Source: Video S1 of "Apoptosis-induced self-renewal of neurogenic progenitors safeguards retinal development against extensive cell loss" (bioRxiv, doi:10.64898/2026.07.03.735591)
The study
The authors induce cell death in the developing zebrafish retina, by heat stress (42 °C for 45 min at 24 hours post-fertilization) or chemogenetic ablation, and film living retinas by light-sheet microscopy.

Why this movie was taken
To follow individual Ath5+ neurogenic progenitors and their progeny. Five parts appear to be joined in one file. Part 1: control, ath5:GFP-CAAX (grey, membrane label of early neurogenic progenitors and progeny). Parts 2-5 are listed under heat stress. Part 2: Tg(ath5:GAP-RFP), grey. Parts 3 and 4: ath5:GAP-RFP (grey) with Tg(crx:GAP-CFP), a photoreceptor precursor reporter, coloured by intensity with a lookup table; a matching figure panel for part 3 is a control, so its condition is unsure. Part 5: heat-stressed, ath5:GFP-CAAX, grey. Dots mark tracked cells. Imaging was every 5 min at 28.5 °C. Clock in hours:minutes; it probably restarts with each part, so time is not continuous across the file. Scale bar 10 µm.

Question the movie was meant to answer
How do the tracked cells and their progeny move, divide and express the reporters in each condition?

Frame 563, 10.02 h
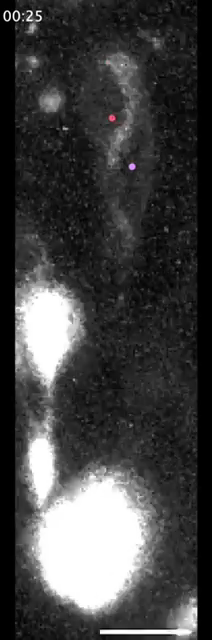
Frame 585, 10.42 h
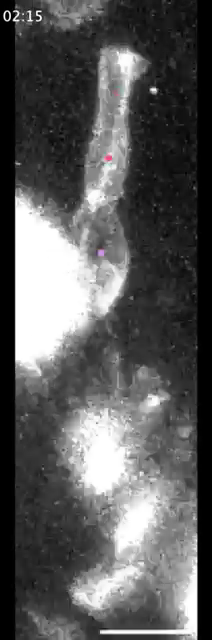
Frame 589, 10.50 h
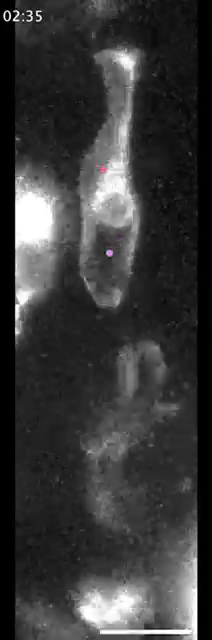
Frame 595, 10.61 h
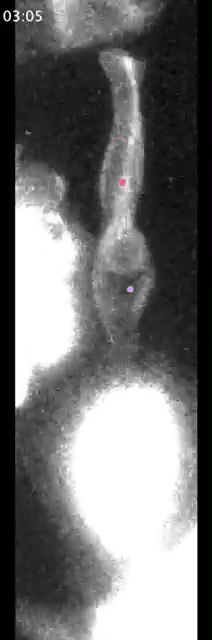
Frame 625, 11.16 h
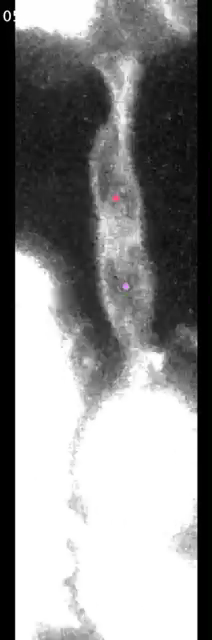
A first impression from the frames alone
A round, membrane-rich body of about 4 µm travels with an Ath5+ progenitor before it divides: Golgi, sister overlap, or an engulfed corpse. Seen: at 02:35 GFP-CAAX outlines a discrete, nearly circular body. At 02:55 and 03:05 it remains as a smooth disc with a brighter apical cap, keeping its place beside the dark nuclear region as the soma moves basally. By 04:35 it is no longer clear. Notes 17-18 favoured Golgi or endosomes. Inference: its size, sharp edge and ring-like start also fit a phagosome holding a dying-cell fragment. Other embryonic epithelia are known to clear apoptotic cells this way. If a neurogenic progenitor engulfs a corpse hours before an extra division, that would be a direct cellular route by which death could inform lineage behaviour. Overlap with the sister's basal end is the main mundane alternative.

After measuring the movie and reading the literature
Round body between sister cells is probably overlap
In one heat-stressed fish retina, a smooth, round, membrane-bright patch sits above the nucleus of one tracked cell for about 40 minutes; in a flat projected view it looks more like overlapping sister cells and the cell's own internal membranes than a swallowed dead cell, but the movie cannot settle this.

What cannot be tested comes first. Whether the round body is inside the cell needs the raw z-stack, a Golgi or phagosome marker and a death sensor; none is available. The shape is seen; its cause is inferred, for 1 lineage.

Seen: after an Ath5+ progenitor divides in the heat-stressed retina of part 5, its daughters stay stacked. In 5 decoded frames, 02:35 to 03:15, a bright rounded patch lies just apical of the deeper daughter's dark, probably nuclear, region. It is brighter (median 145-182) than either neighbouring interior (64-119). Only 2 of 6 frames allow a circle fit, 5.5-5.7 µm. It is not there at 02:15 or 02:25 and is lost by 03:25, so the range to frame 613 is too long.

A swallowed corpse is not supported. Unlabelled cargo should be dark within a bright shell; here the core is within 3-7% of the rim. Labelled debris in the same movie is near saturation, 20-72% of pixels above 230 in 5 of 5 images, against 0-2% in 5 of 5 disc frames. No uptake is seen. Neither argument is final: digestion could change cargo, and sampling is 10 min.

The plainer account is that the upper sister's rounded end overlaps the deeper one in a projected view. The patch fills exactly the join; bright arcs mark the same contact before and after, and part 3 shows a rounded sister end over its sister. Another round body appears between two sisters of the next generation, at frame 649 only. The deeper sister's own membranes can add light: in zebrafish retinal progenitors the Golgi lies always apical of the nucleus.

Measurements against this: neither the sum nor the maximum of the two interiors reproduces the brightness, so contact membrane or organelles must contribute. A sister-pair score found bright zones in 1 of 11 control frames and 5 of 22 in part 5, but missed 3 of the 5 disc frames. The frame 649 body has a rim brighter than its core (195 versus 148), and debris abuts the cells just before. I therefore put overlap and own membranes together at about 80%, a corpse at 9-10%.

Figure S2D prints this lineage at 02:45 without comment on the zone, and the paper leaves neuroepithelial corpse removal open. What remains new is one unexplained shape, of little weight until the z-stack is checked.

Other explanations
Golgi/endosomal cluster (about 35% as main cause). For: zebrafish retinal progenitor Golgi stays apical to the nucleus (PMC7900515). Against: a 4-6 µm smooth disc is large for Golgi; no marker; not distinct in control part 1.
Engulfed corpse or phagosome (about 10%). For: size within the 4-7 µm used for dying bodies in zebrafish retina (PMC10820749); abundant caspase-positive cells 10 h after heat stress (Fig 1, Fig S1); bright debris abuts these cells at 627, 641, 645 and 647, just before the ring at 649. Against: unlabelled cargo predicts a dark lumen, but the core equals the rim within 3-7% in 2 fitted frames; 5 of 5 measured debris images are brighter and more saturated, 20-72% of pixels above 230 against 0-2% in 5 of 5 disc frames. Digestion or lower expression could weaken that contrast. No cup or uptake seen, at 10 min sampling.
Loose body or neighbour in front or behind (about 8%). For: debris does cross these cells. Against: disc stays within the outlines for 5 frames and lacks bright puncta.
Compression or display artefact alone (about 2%): blockiness is present, but the edge recurs in at least 4 frames.

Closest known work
Nearest: PMC7900515 (opened): in zebrafish retinal progenitors the Golgi is always apical to the nucleus and moves with it; same cell type and position, with markers and no heat stress. What is left as new: only an unmarked round shape in 1 lineage. PMC10820749 (opened): zebrafish Müller glia engulf 4-7 µm dying cells; later glia, death sensor, visible cups. PMC4754753 (opened): mouse apical radial glia, Golgi confined to the apical process. PMC13522565 (opened): early zebrafish epithelium engulfs apoptotic cells; other tissue and stage. PMC13181137 (opened): engulfment promotes a progenitor-like state in prostate epithelium. PMC11390485 (abstract only): hair follicle stem cells clear corpses.

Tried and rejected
Additive and maximum overlap brightness: both miss, so not used as proof. Circle fit: 2 of 6 frames usable. Profile between dots: failed in 587 and 607. Automatic debris search mostly missed debris; hand-placed centres used instead, and their 4.8 µm diameters are set by the mask, so size is not compared. Sister-pair brightness score over parts 1-5: found no clear difference by condition and missed 3 of the 5 disc frames (591, 593, 595). Search for an entry event in 579-589: none; bright basal material at 585-587 could not be linked to the disc. Control absence is weak evidence: lower gain and another view.

